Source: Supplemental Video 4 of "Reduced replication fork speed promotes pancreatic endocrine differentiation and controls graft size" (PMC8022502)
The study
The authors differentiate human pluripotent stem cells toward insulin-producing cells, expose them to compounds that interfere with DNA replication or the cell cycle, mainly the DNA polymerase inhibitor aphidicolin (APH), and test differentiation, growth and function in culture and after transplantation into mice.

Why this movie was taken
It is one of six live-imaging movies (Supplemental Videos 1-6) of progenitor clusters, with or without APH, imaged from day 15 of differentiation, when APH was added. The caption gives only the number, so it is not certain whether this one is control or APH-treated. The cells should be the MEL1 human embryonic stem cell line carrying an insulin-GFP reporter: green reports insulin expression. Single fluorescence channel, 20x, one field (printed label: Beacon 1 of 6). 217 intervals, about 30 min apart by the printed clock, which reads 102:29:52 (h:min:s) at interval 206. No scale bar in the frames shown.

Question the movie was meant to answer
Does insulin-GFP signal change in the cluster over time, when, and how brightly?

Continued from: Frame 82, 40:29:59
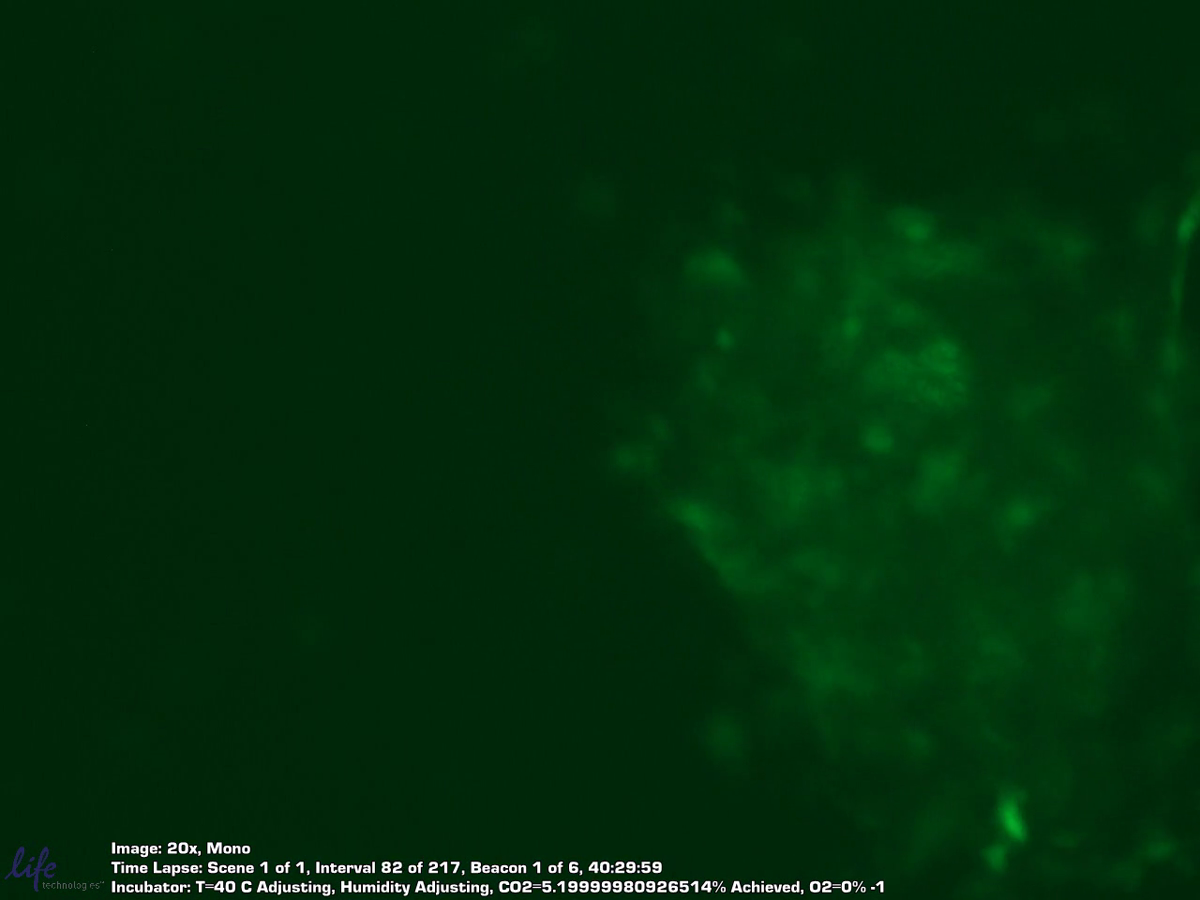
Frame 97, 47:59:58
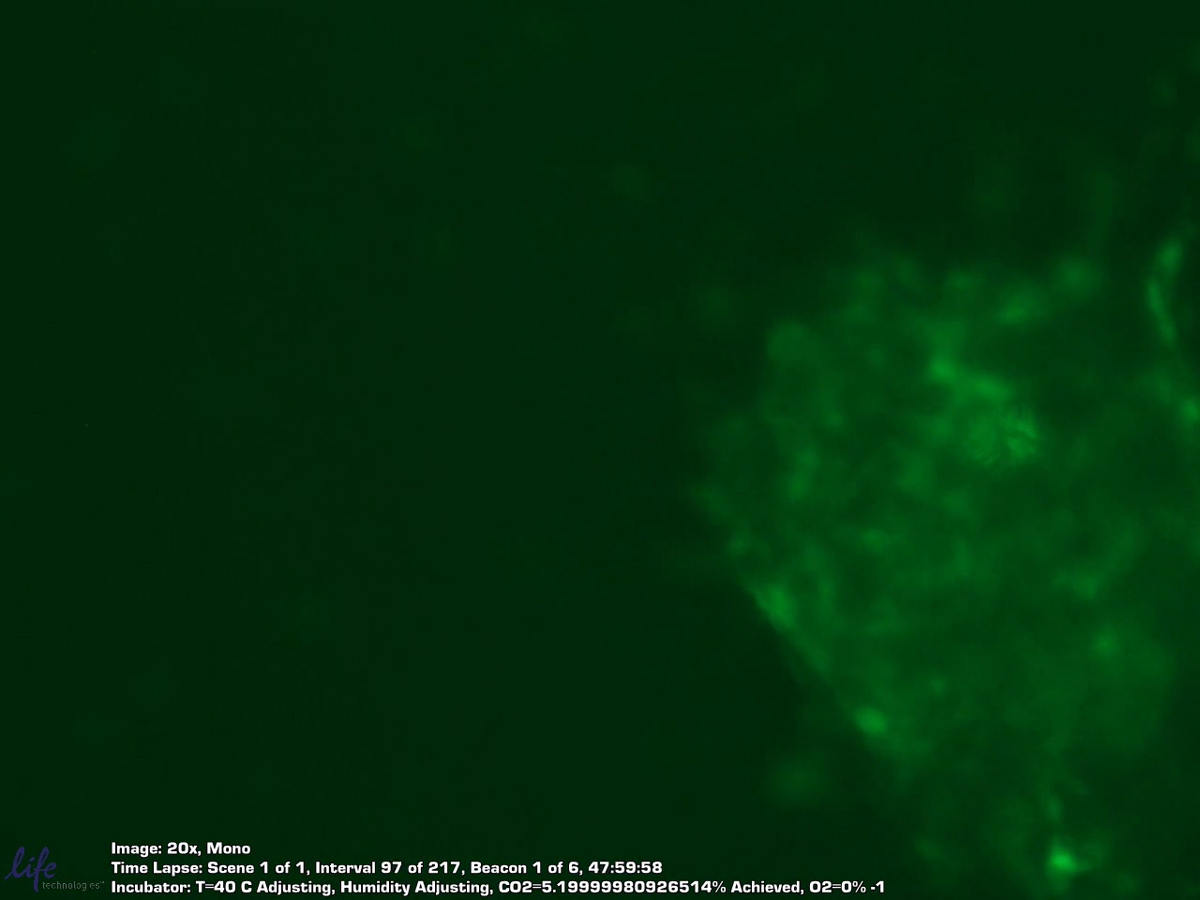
The cluster keeps raising its overall insulin reporter while contracting. Its interior brightens steadily throughout, by roughly a third per area and half in total since 40.5 h, and fills with many weak GFP-positive patches while the medium stays dark. A larger total from a shrinking area means that tighter packing alone cannot explain the rise, so GFP is probably accumulating in more cells or to higher levels, though focus can add to it. At two days, a treatment effect would have had time to appear, but all five companion fields also brighten over these hours, to very different levels, so a rise by itself cannot be credited to APH.

Compaction is now better supported than drift alone: the medium-facing side moves inward while the elongated cell on the opposite side shifts toward it. By about 45.5 h, two positive cells mark the ends of a straight lower edge, probably a margin under tension from contracting cells or stretched matrix.

The broad patch resolves from about 43 h into an elongated positive band, which brightens, above a mottled area. This favours several overlapping cells, although the mottling could still include fragmentation. The lower-margin cell changes from elongated to compact, with a faint strand above it.

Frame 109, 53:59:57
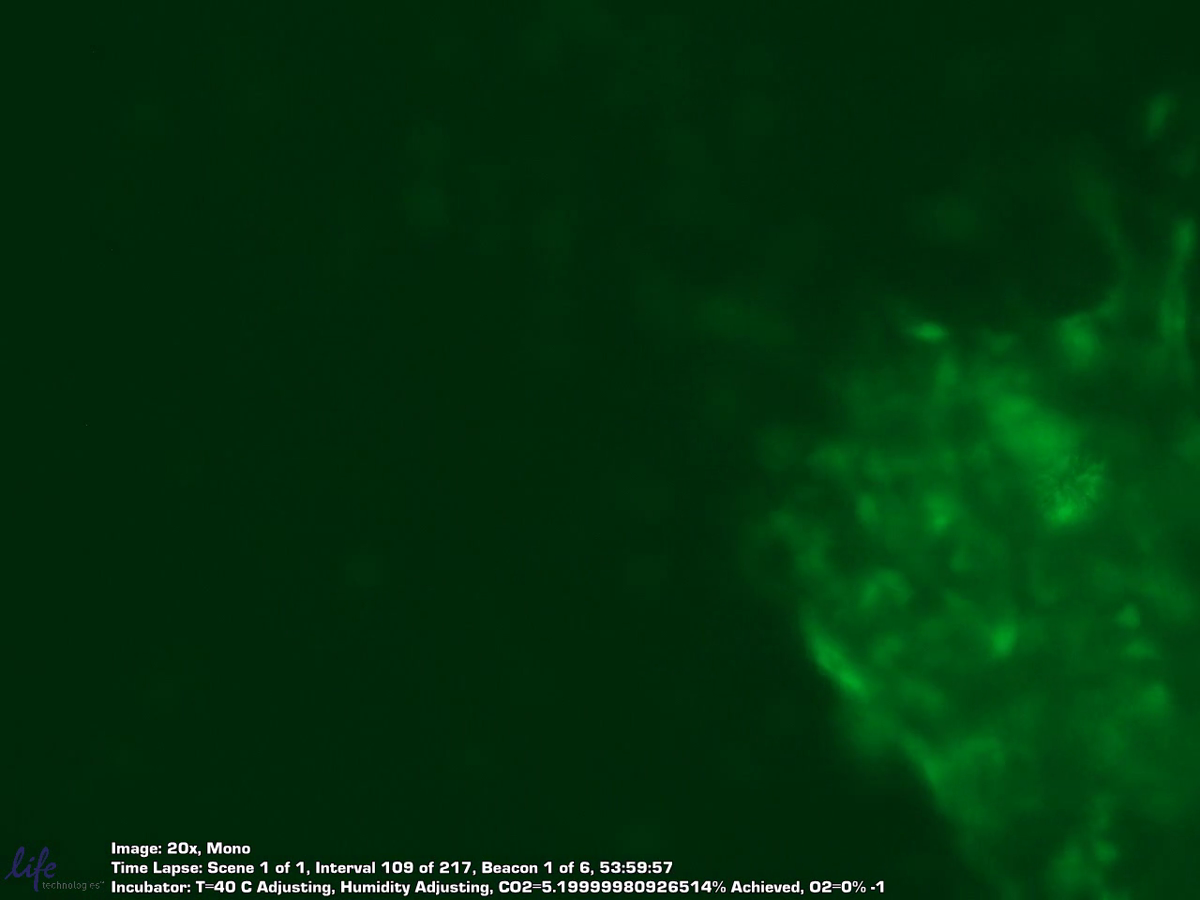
Individual insulin-positive cells now stand out within the cluster, while the tissue keeps pulling together. From about 50 to 51 h the interior changes from hazy patches to many distinct GFP-positive cells, some tapered or curved, and they are generally brighter by 54 h. Continued GFP accumulation probably explains part of this, with a change in focus or flattening adding to it; an APH effect still cannot be assigned.

The upper and medium-facing margins retreat faster than the interior. A positive cell on the lower edge stretches into a spindle along it from about 51 h, and that straight edge becomes uneven by 53 to 54 h. From about 52 h a concave strand spans the upper margin to cells beyond it, as expected of tissue under tension between attachment points. The bright lower-margin cell fades as the cluster shifts, partly out of view.

The mottled area keeps fine, radiating streaks, narrower than whole cells, so overlapping cells alone no longer explain it well; fragments, autofluorescent debris or packed processes are possible.

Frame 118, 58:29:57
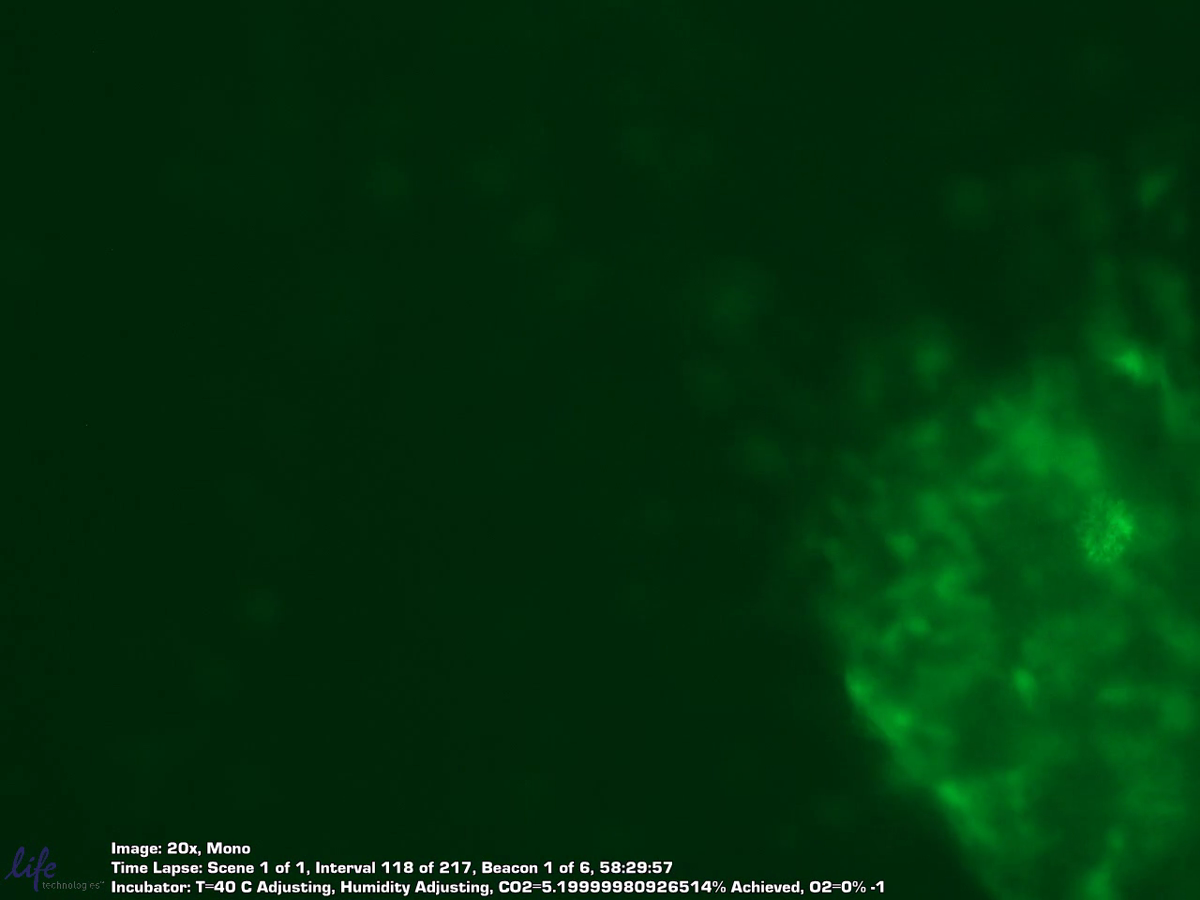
The insulin-positive cells reorganise while the reporter keeps rising. The visible tissue becomes about a sixth brighter per area and roughly a tenth brighter in total, although part of the cluster has left the field, so tighter packing alone does not explain it and GFP is probably still accumulating. Much of the cluster moves together, so drift or pulling from tissue outside the field explains much of the displacement. Only the upper, medium-facing shoulder draws in farther and becomes rounder, which fits continued local compaction. Faint, blurred spots lie beyond it by 58 h, possibly cells or fragments left out of focus.

The spindle cell on the lower edge shows two peaks from about 57 h, probably overlapping neighbours separating or one cell reshaping; division is not established. Positive cells briefly form a ring around a dim centre at about 55 to 56 h, perhaps around GFP-negative cells, then that pattern breaks up. A compact interior cell elongates by 57 h and then dims.

The streaked area condenses into a rounded, granular body, sharper than the hazy band beside it. This favours a fragmenting cell or autofluorescent debris in another focal plane over packed processes, so its brightness should not be counted as insulin activation.

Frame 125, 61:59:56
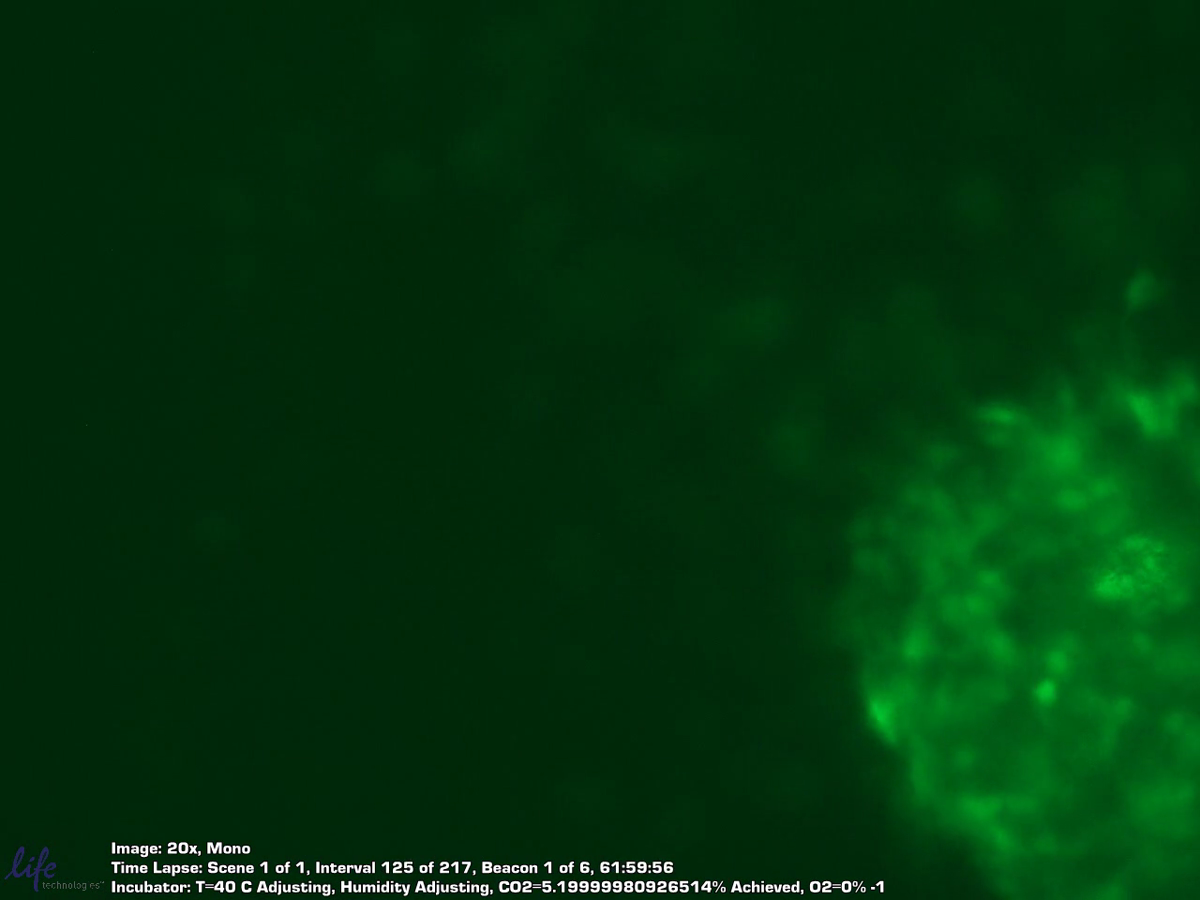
The cluster is contracting into a rounder mass as its insulin reporter continues to climb. Total GFP in view rises by about 7% although less of the cluster is in the field, so some real accumulation is likely beyond packing. The medium also brightens slightly from about 60.5 h, here and in every companion field, so part of the raw interior brightening is shared background.

The upper margin moves toward the interior, drawing GFP-positive cells with it. One of the blurred outlying spots sharpens and, from about 60 h, probably becomes the elongated cell lying flat along this margin. Another positive cell farther out approaches faster than the margin retreats, mostly after 60 h, so shared drift alone cannot explain it; active migration or traction through a thin strand are both possible.

The lower-edge spindle shortens to a compact cell by 60 h as the straight edge becomes curved, probably because tension there has dropped. Inside, an elongated cell becomes compact and brighter beside a dimmer neighbour visible from about 59.5 h; unequal GFP argues against division.

The granular body loosens into an incomplete ring, then spreads. Loosening debris fits, but so would a living cell rearranging autofluorescent vesicles, so fragmentation is less certain than I suggested.

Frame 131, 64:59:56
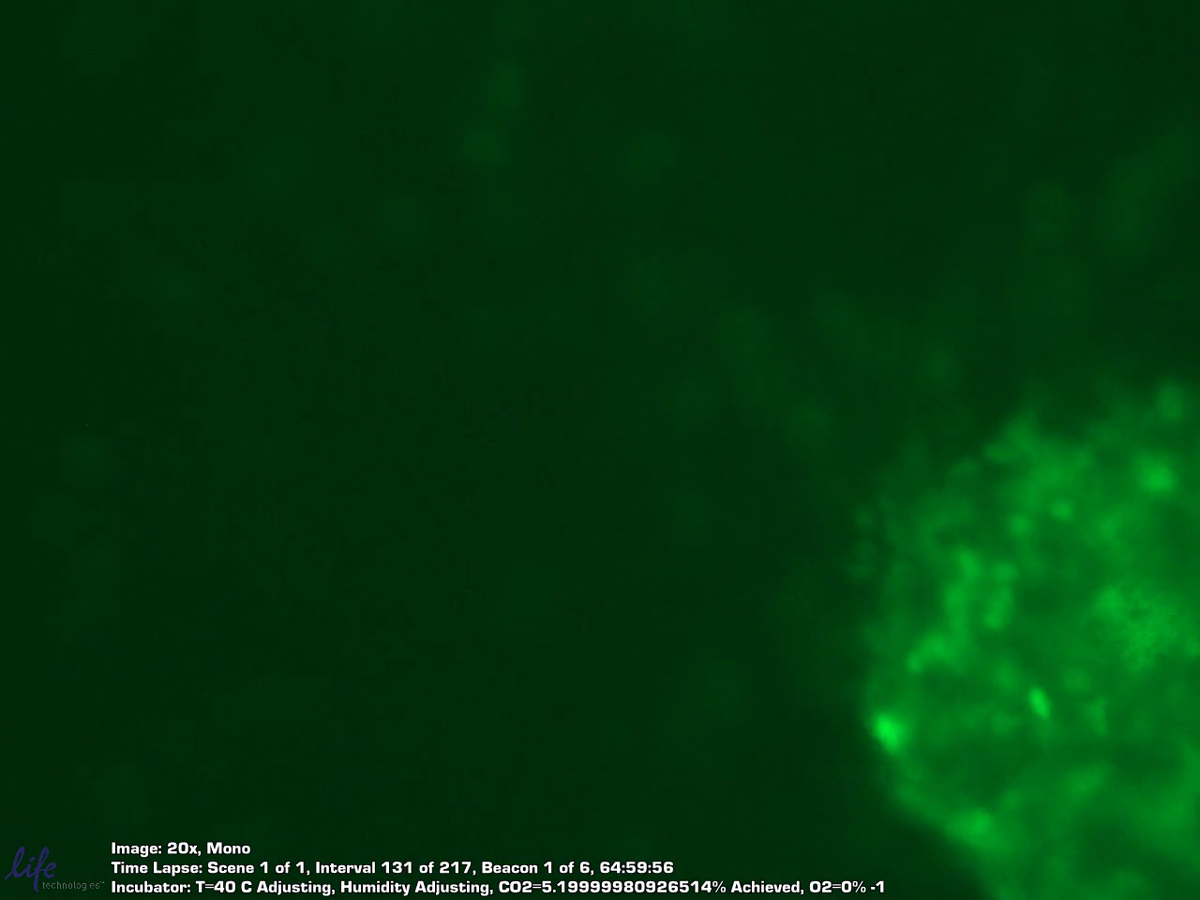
The cluster is still drawing in from its upper side and taking up positive cells there, while its insulin reporter rises more slowly. The tissue in view becomes about an eighth brighter per area but only about 5% brighter in total, so packing now explains much of the change and new activation is hard to separate from it. The outlying cell closes on the upper margin fastest between about 63 and 64 h, then slows as it arrives at the edge. It gains on the retreating margin throughout, so migration or traction adds to any shared drift. The broad positive cell ahead of it becomes compact by about 64 h, probably by withdrawing protrusions.

Inside, a hazy group on the medium-facing side resolves into connected positive cells around a dim gap, consistent with rearrangement around GFP-negative cells or a change in focus. The compact interior cell loses its dimmer neighbour from view by 63 h and becomes a spindle. The lower-edge cell broadens, then becomes compact and brighter within the last half hour, too fast for GFP synthesis alone.

The granular body grows finer and fainter but stays together, which fits vesicle redistribution or defocus as well as dispersing debris.

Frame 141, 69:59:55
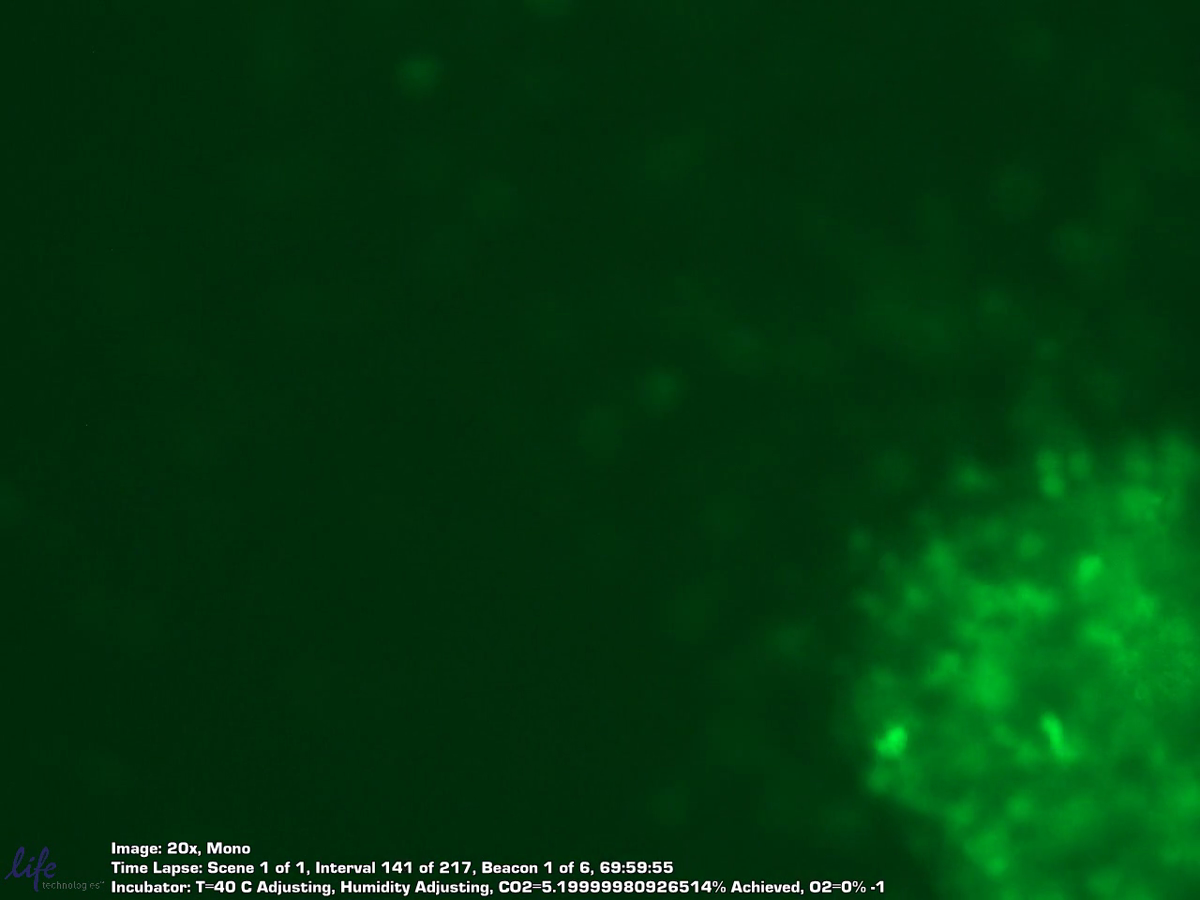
The cluster keeps drawing in from its upper side, and the insulin-positive cells there become easier to see one by one. The hazy tissue behind them retreats while the medium-facing side and lower-margin cell hold nearly still. Two neighbouring cells on the upper edge move apart by about 67.5 h and stand clear of it, so this edge is probably loosening as the interior packs together. Several faint spots farther out become more distinct, and two drift steadily away from the cluster. That opposes the margin's movement, so they may be weakly positive or autofluorescent cells migrating off; floating cells are also possible.

The connected cells around the dim gap form a clear ring at 66 to 66.5 h, then close into a broad patch, as rearranging or overlapping cells would. The interior spindle gains a bent extension by 70 h, either a protrusion or a neighbour. Total reporter shows no clear rise. The granular body briefly opens into a ring, then fades toward the field edge, leaving its identity unresolved.

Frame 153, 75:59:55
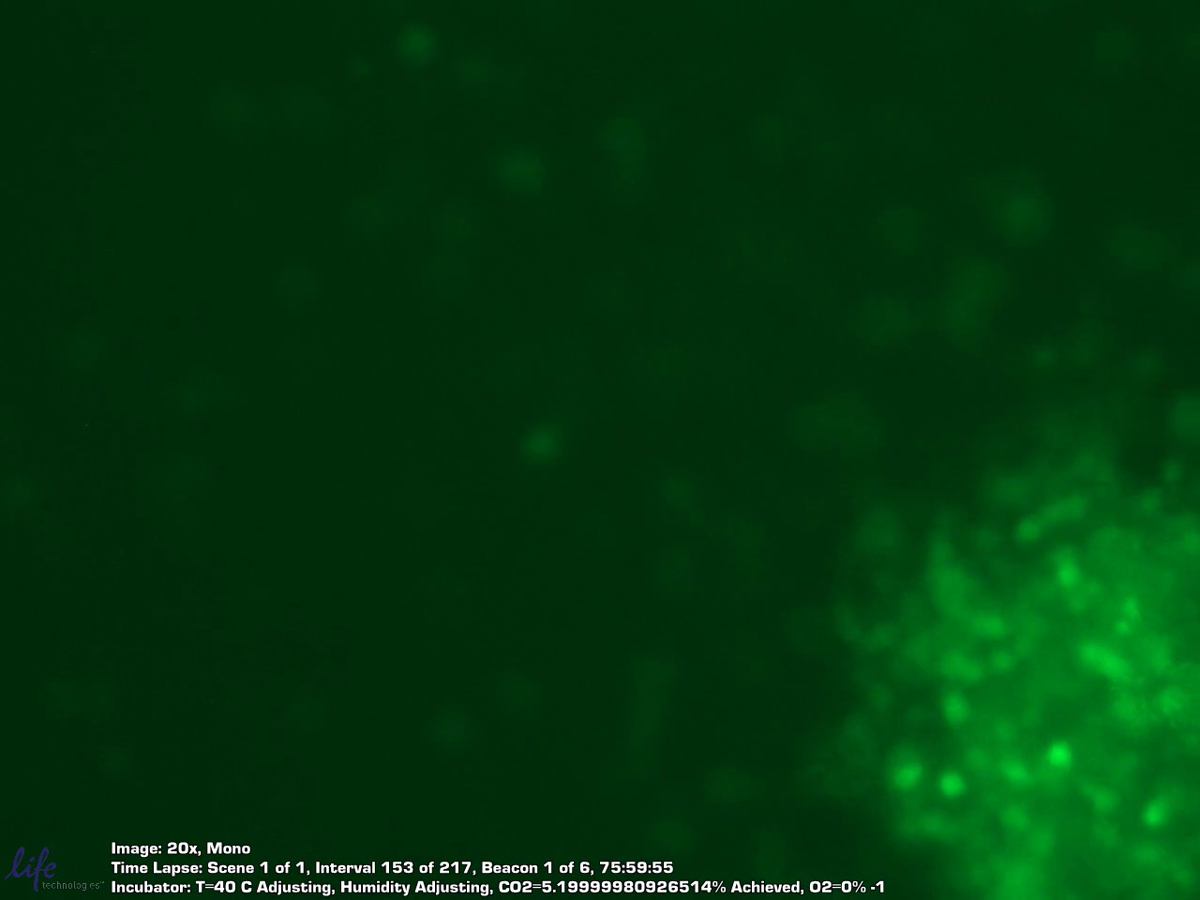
The cluster's insulin reporter passes its maximum in this interval: the visible tissue is brightest at about 72 to 73 h and by 76 h has lost about a tenth per area, and total GFP in view is down by about a sixth since 70 h. The companion fields also stop rising between about 62 and 72 h, so the turn is probably something they share, such as culture or imaging conditions, and not specific to this cluster. Its outer layer is loosening while insulin-positive cells inside resolve into separate, mostly compact cells. From about 74 h the upper and medium-facing edges blur into a dim halo, and by 76 h more faint spots lie beyond it. Weakly positive cells leaving would explain this, but focus and debris could too, and individual spots cannot be followed reliably. Two upper-edge cells still move inward and become one streak by 76 h, probably touching or overlapping.

The bright lower-margin cell looks compact at 71 h, becomes elongated and two-peaked at 72 h, and by 74 h is two separate, dimmer cells of similar brightness. That sequence and the even GFP fit division better than the earlier separations did, but the signal was already lobed at 70 h, so two overlapping cells remain possible. Division this late would argue against a complete replication block in that cell.

The interior spindle loses its bent extension by 72 h, favouring a retracted protrusion over a neighbour.

